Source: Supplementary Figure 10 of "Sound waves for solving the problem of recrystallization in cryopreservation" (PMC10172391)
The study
The authors freeze mixed-stage C. elegans (N2; L1 larvae to adults, about 200 per plate) in 15% glycerol at -0.6 °C/min to -80 °C, store them for 48 h, and rewarm them with high intensity focused ultrasound (HIFU) or in standard ways (air or a 37 °C water bath). Worms are then put on a plate with food, and mobility (immediately and at 24 h) and reproductive capacity are checked.

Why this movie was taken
Probably to document worms after freezing and HIFU rewarming. This is unsure: the text describes Figure S10 as a heating simulation and Figure S11 as worm videos, but this file shows worms, so the numbering may be shifted. The rewarming settings, the time after rewarming and the stages in view are not stated for this file. Single view, apparently transmitted light, with no fluorescent marker described. Frame interval, playback speed and scale are not given.

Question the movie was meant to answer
What are the condition and movement, if any, of worms of different sizes after freezing and rewarming?

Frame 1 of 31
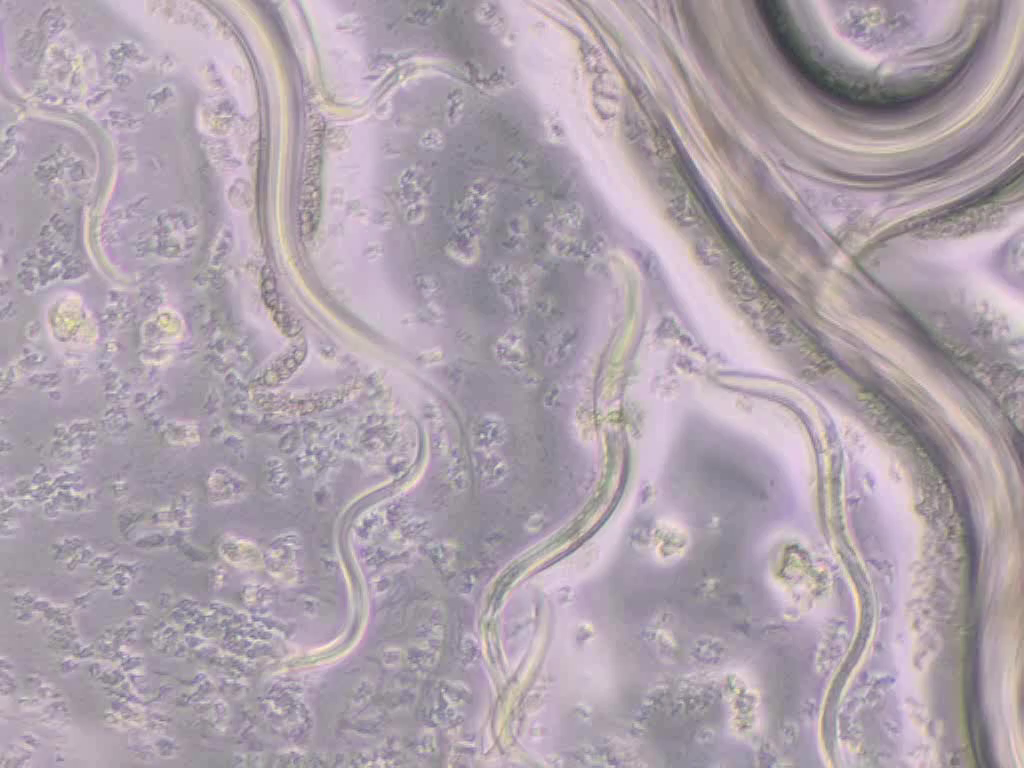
This is a mixed-age population of C. elegans, small juveniles lying among much thicker bodies that are probably late larvae or adults, with granular clumps around them that are likely bacteria and debris. Each worm is a pressurised tube: a collagen cuticle and hypodermis enclose four bands of body-wall muscle, the gut and, in older animals, the gonad. Motor neurons excite muscle on one side while inhibiting the opposite side, and the resulting bends travel along the body, pushing the worm by working against internal pressure and the surface.

Freezing threatens all of these parts. Ice draws water out of cells and can tear membranes; glycerol limits this, but slow or uneven rewarming lets ice recrystallise, and focused ultrasound can overheat tissue locally. Larger bodies may suffer more, because water and glycerol have farther to travel.

At this moment the worms are structurally whole. The small ones have continuous outlines and smooth S-shaped bends, and the large bodies, one tightly curved, show no obvious rupture or spilled contents, though their internal organs are poorly resolved. Curved posture is compatible with working muscle, but worms can also be fixed in a bend, so one frame cannot show viability. Travelling bends in later frames would show that nerve and muscle still work together.

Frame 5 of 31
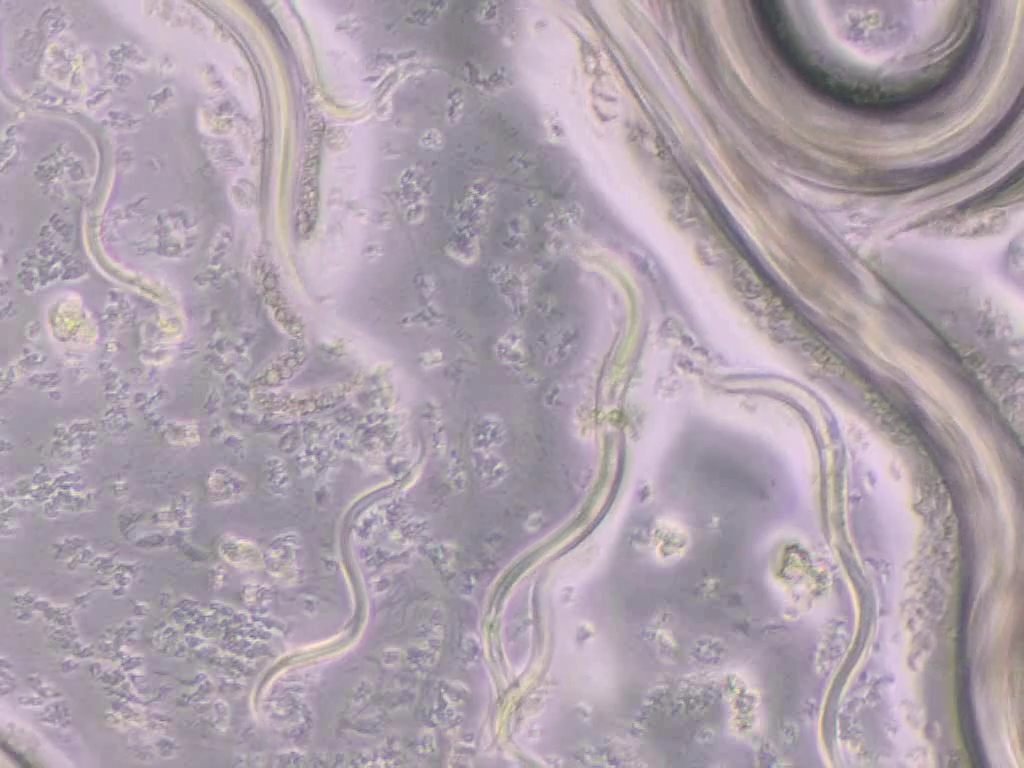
Several of the thinner worms are alive and crawling, so nerve, muscle and internal pressure still work together in them. One small worm extends its leading end and curls it into a new bend while its thin rear end draws in, yet its middle bends stay at almost the same places among the stationary clumps. The body is therefore sliding through its own curves: contraction must be passing backward along the worm about as fast as it advances, with little slip. A neighbour pushes into a granular clump, and an intermediate-sized worm withdraws its long, tapered tail along its previous path.

Another small worm flexes one end sideways and returns it while its midbody barely moves, probably a foraging head sweep, since head muscles have finer motor control than the trunk.

The thickest worms hardly change outline. That does not show freezing injury; they may be resting or sliding slowly. The fixed-posture explanation is now ruled out for the crawling worms, though movement alone cannot show that the germline survived.

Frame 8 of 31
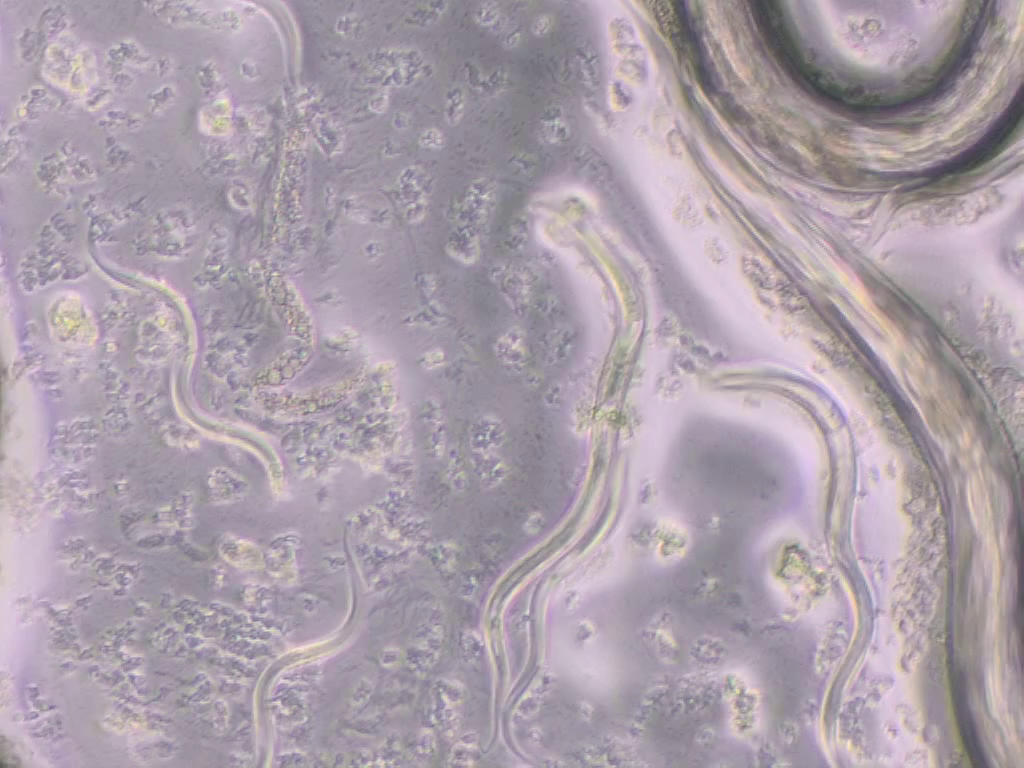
Crawling is now sustained and well coordinated across several body sizes. The small worm beside the isolated granular clump glides past it along a sinuous track, while another draws its thin tail through bends its trunk had already made and carries its front out of view. Head circuits are probably setting each new bend, with motor neurons and stretch feedback relaying it backward. The intermediate-sized worm has withdrawn completely, so its propulsion was not limited to a brief twitch.

The worm that swept its front near the thick body does so again, and a pale band across its body edges forward along its curve by about half a body width. It is therefore creeping rather than held in place. In the neighbouring pair, one worm's upper end pushes outward and gathers material at its tip, and the slimmer worm straightens alongside it.

The coiled thick worm's streaked interior resolves into granules that still shift along its axis, so it has slowed but is probably sliding, and the long one narrows at its upper part. Both changes suggest motility in larger animals too, but not fertility.

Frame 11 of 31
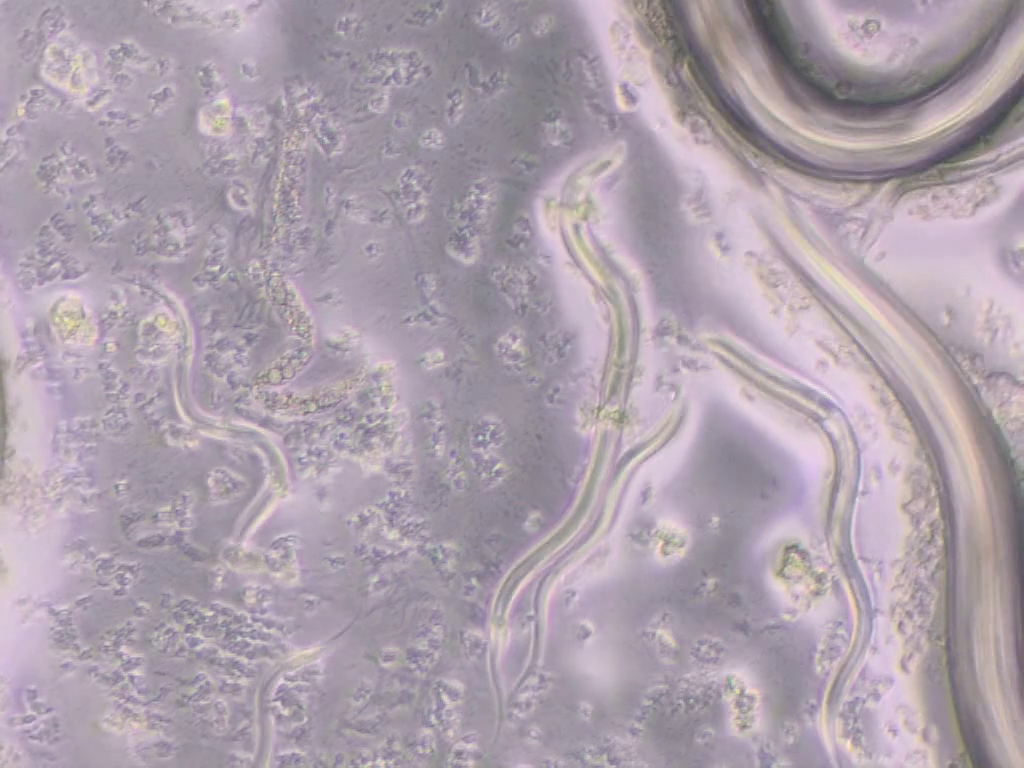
Locomotion now clearly includes the largest animals. The long thick worm draws its tapering end back along its curve, confirming the suspected lengthwise slide, and the coiled worm's granular interior smears along its axis, probably because it too is sliding fast enough to blur. Its body-wall muscles therefore seem to be working, even though the coil keeps its shape as the body passes through it.

The smaller worms keep making new bends at the front. The one beside the isolated clump turns its leading end the opposite way while its tail follows the old track, as expected when dorsal and ventral muscles alternate. In the pair, the thicker worm pushes its tip through the collected material, leaving it as a collar, and the slimmer one steers away from its flank.

The slow worm near the thick body lifts its front into a new bend and keeps creeping forward. Its pale band, which may mark the end of the pharynx, now lies about two body widths ahead of where it was at the start. Its trunk is therefore propelling it, and its front is probably its head. Fertility remains untested.

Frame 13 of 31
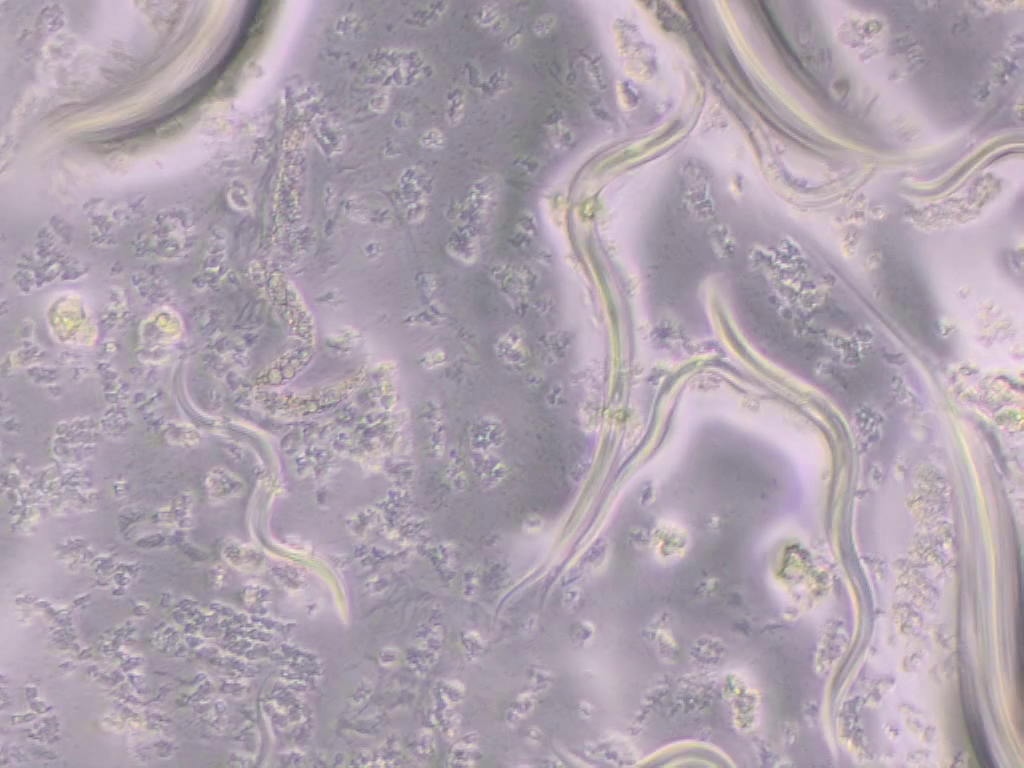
Both thick worms are crawling forward, driving their full length through bends already set rather than just shifting in place. The long one now trails a fine whip-like tail along its old path, so it is moving head first; an adult with such a tail would be a hermaphrodite. The coiled worm has also slid on, leaving only a tapering end in its curve. A thick tapered end entering at the opposite upper edge may be the same animal's front or another worm.

The small worms keep alternating bends. The thicker of the pair slides through two debris collars that stay put, while the slimmer one turns along the slow worm's flank. The slow worm's front was already lifting before clear contact, so a touch response cannot be claimed.

One sinuous, worm-wide column of granules and droplets makes no bends of its own. Its upper part shifted sideways only as the intermediate worm beside it withdrew, probably carried passively, and it has lain still since. It may be a degenerated carcass, or bacteria in an old track, so survival need not be complete.

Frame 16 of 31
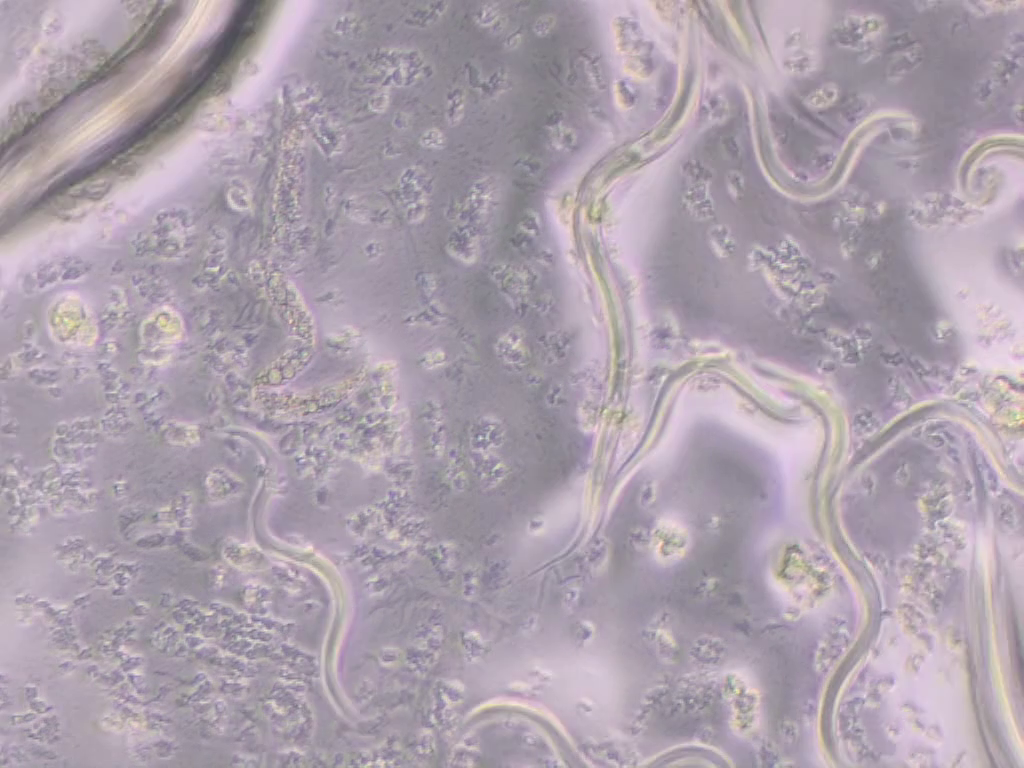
Crawling now spans the whole population, and one worm changes direction. The slow worm slides backward: its front is pulled in by several body widths, and at its other end the thicker trunk fills the track where only its taper lay before. Tail and front retreat together along the same curves, so this is a real reversal and not just head withdrawal. The slimmer worm was already alongside, so touch could have triggered it, but a spontaneous reversal would look the same.

One thick adult-sized animal carries its tapering end almost out of its old coil, while the thick worm at the opposite upper edge drives its full girth across the corner, so the end seen there earlier was leading, probably its head. The long worm has left its tail groove empty.

A small worm beside the vacated coil completes an S-bend and extends its tip into the cleared space, and two others advance into view. The one nearer the slow worm reaches its flank. At the far side, another worm draws back and curls its tip tightly. This may be a reversal with a deep turn, as unfrozen worms use to reorient, but its hidden body prevents certainty.

The granular column remains motionless.

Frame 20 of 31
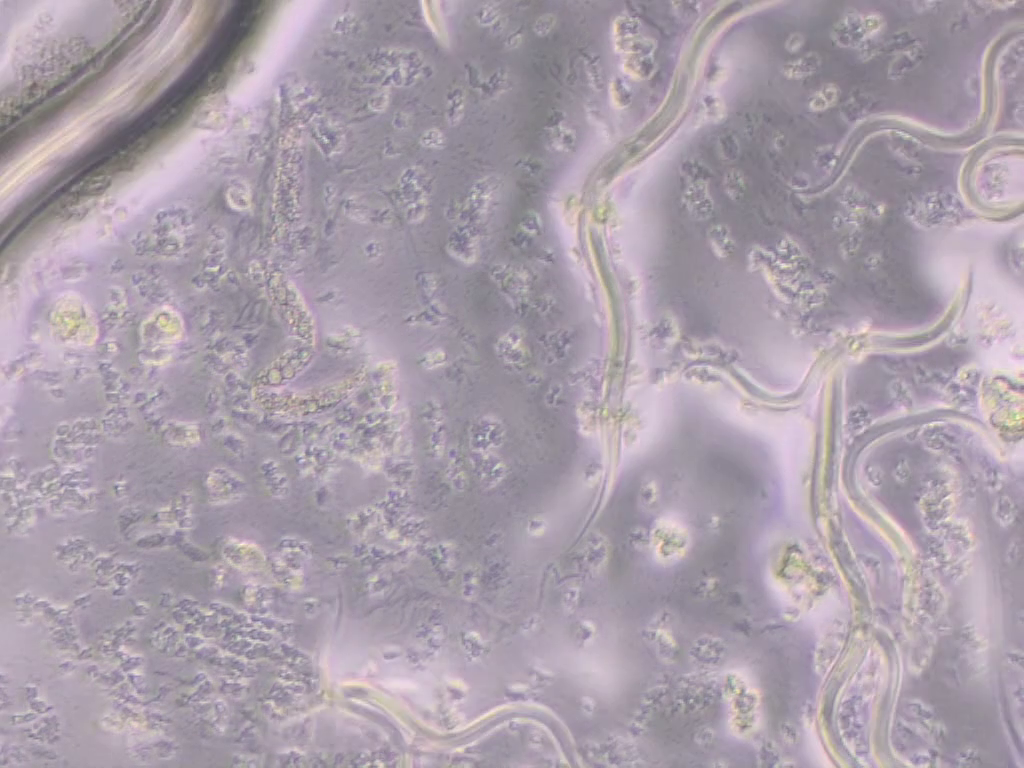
Worms are now meeting, steering around and crossing one another, so they can redirect propulsion rather than merely repeat a fixed gait. The slow worm has completed its reversal: its pale band lies about six body widths behind where it was just before the slimmer worm reached it, and it now holds still. The slimmer worm has probably crossed it: its rear follows the bends its front made, while a tapered front emerges on the far side and curls away, though the overlap leaves some doubt about which body owns that end.

Two juveniles elsewhere meet head on, overlap and both continue forward past each other, so contact does not always make these worms reverse.

The neighbour on the slow worm's other flank bends sharply along it, then noses into granular material, its tail following the same curve. Another worm rises from below and brings its front to the slow worm's flank. Touch neurons could guide such turns, but so could the bodies acting as barriers.

The worm with the curled tip has extended that curl into a smooth open loop, strengthening the deep-turn reading. The collared worm draws its taper up through the lower collar, still advancing. The granular column stays inert.

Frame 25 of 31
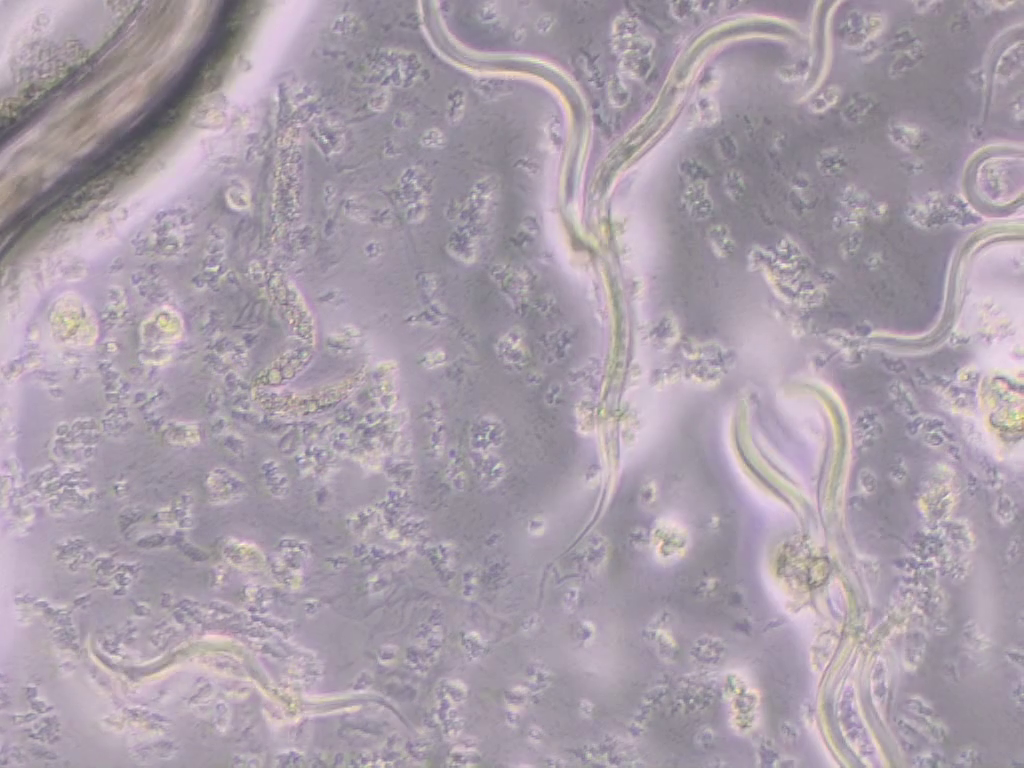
The slimmer worm has completed its crossing: its tail followed the path of its front through the junction and out the far side, so the tapered end there was its own, settling the earlier doubt. Once clear of it, the slow worm bends its front over, showing that these muscles still work.

A second front emerges beside the granular clump and extends upward. It belongs to the worm that rose from below, which has passed across the slow worm's body; its thin tail is drawn up behind it on the flank it came from. The neighbour travels the other way, through the granular material and down along the slow worm, its own tail following. Two worms thus exchange sides through one junction without stopping.

A newcomer carries a full S-bend down to the collared worm and presses its nose against it at the upper collar. The collared worm's front arches over at about the same time while its tail barely moves, so its advance has slowed; whether contact caused this is unclear.

Another small worm ploughs through the dense granular patch, scattering what are probably bacteria; feeding is not resolved. The thick worm's shifting interior suggests continued sliding, while the granular column remains inert.

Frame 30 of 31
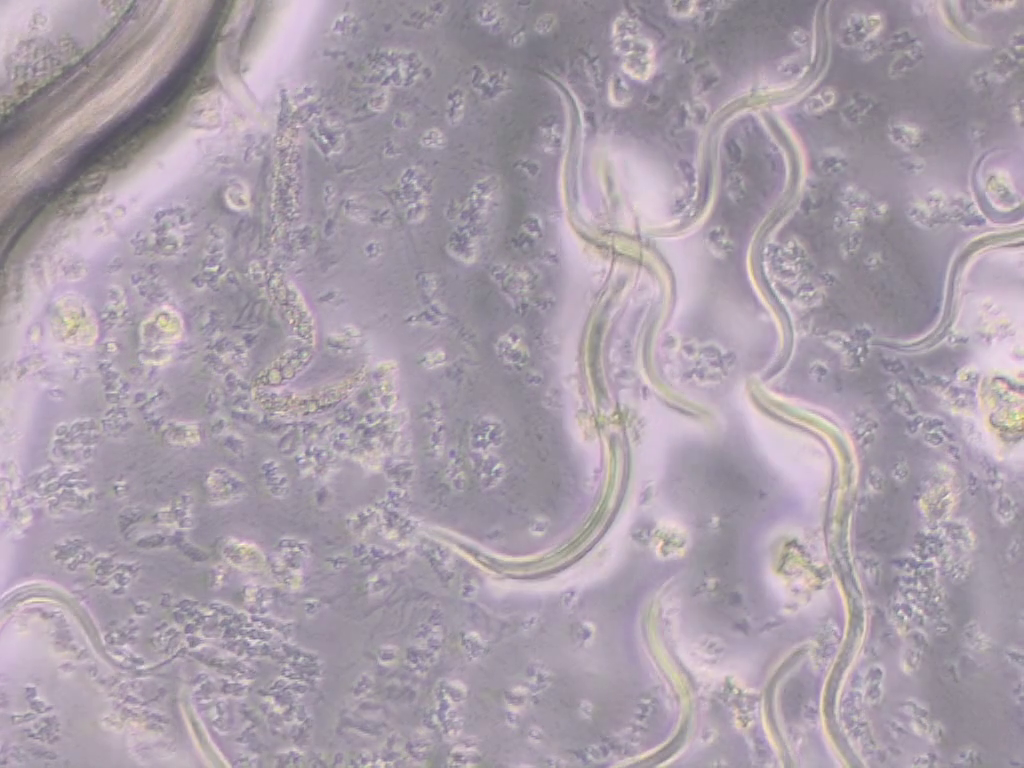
The collared worm has switched from forward crawling to reversal, the second clear backward run after the slow worm's, so the backward motor program works in more than one animal. Its front withdraws toward the upper collar while its thick trunk slides back through the lower one, and its tail swings into a new bend instead of following an old track. Body waves must now run from tail to head; in unfrozen worms, A-type motor neurons generate this rhythm and AVA command neurons gate it (PMC5780044). The newcomer had touched its flank and crossed it just beforehand, but the worm's own front had also met another worm. Either touch, or a spontaneous reversal, could explain the switch.

The worm that emerged by the granular clump has slid clear in a full S-shape. The slow worm briefly curled against it, then straightened toward its departing tail. At the far side, the looped worm's thin tail now trails through its loop, so its body has followed its front around the tight turn. The crawler in the granular patch moves away, and more small worms enter. The thick worm's shifting internal streaks suggest it is still sliding, while the granular column stays inert.

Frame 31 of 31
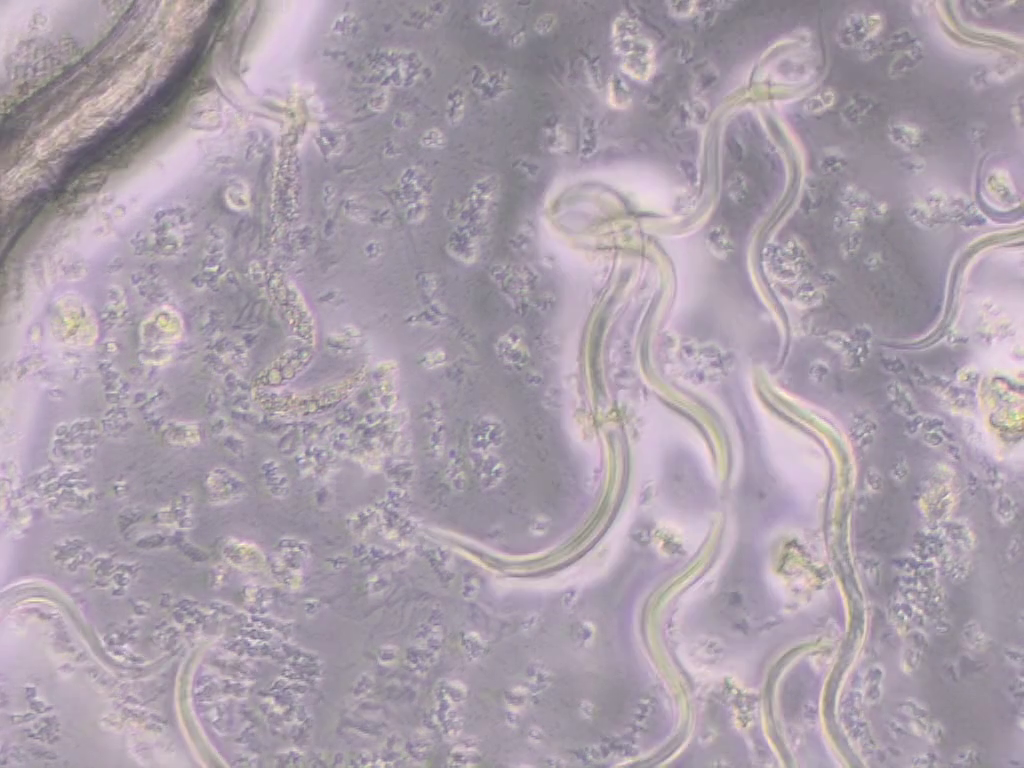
The worms go on steering independently, some advancing while others hold position. The collared worm's reversal has paused or ended: its tail and trunk barely move between the collars, although overlap hides its front. The worm that crossed it adds another front bend and comes nearly tip to tip with one extending from below. The S-shaped worm draws its tail clear of the nearly still slow worm while a front, probably its own, curves over another body. A new loop above the collared worm could belong to either of two overlapping animals.

The thick worm's streaked interior now resolves into granules, so it has probably slowed; its earlier blur fits sliding. A small worm reaches the granular column's upper end, and the column still does not bend, strengthening the carcass-or-debris reading.

Overall, juveniles and adult-sized worms here retain coordinated nerve and muscle function, including reversals in two animals. If these worms were HIFU-rewarmed, that supports recovery of motility; the clip cannot give a survival rate or test forward crawling speed or fertility.

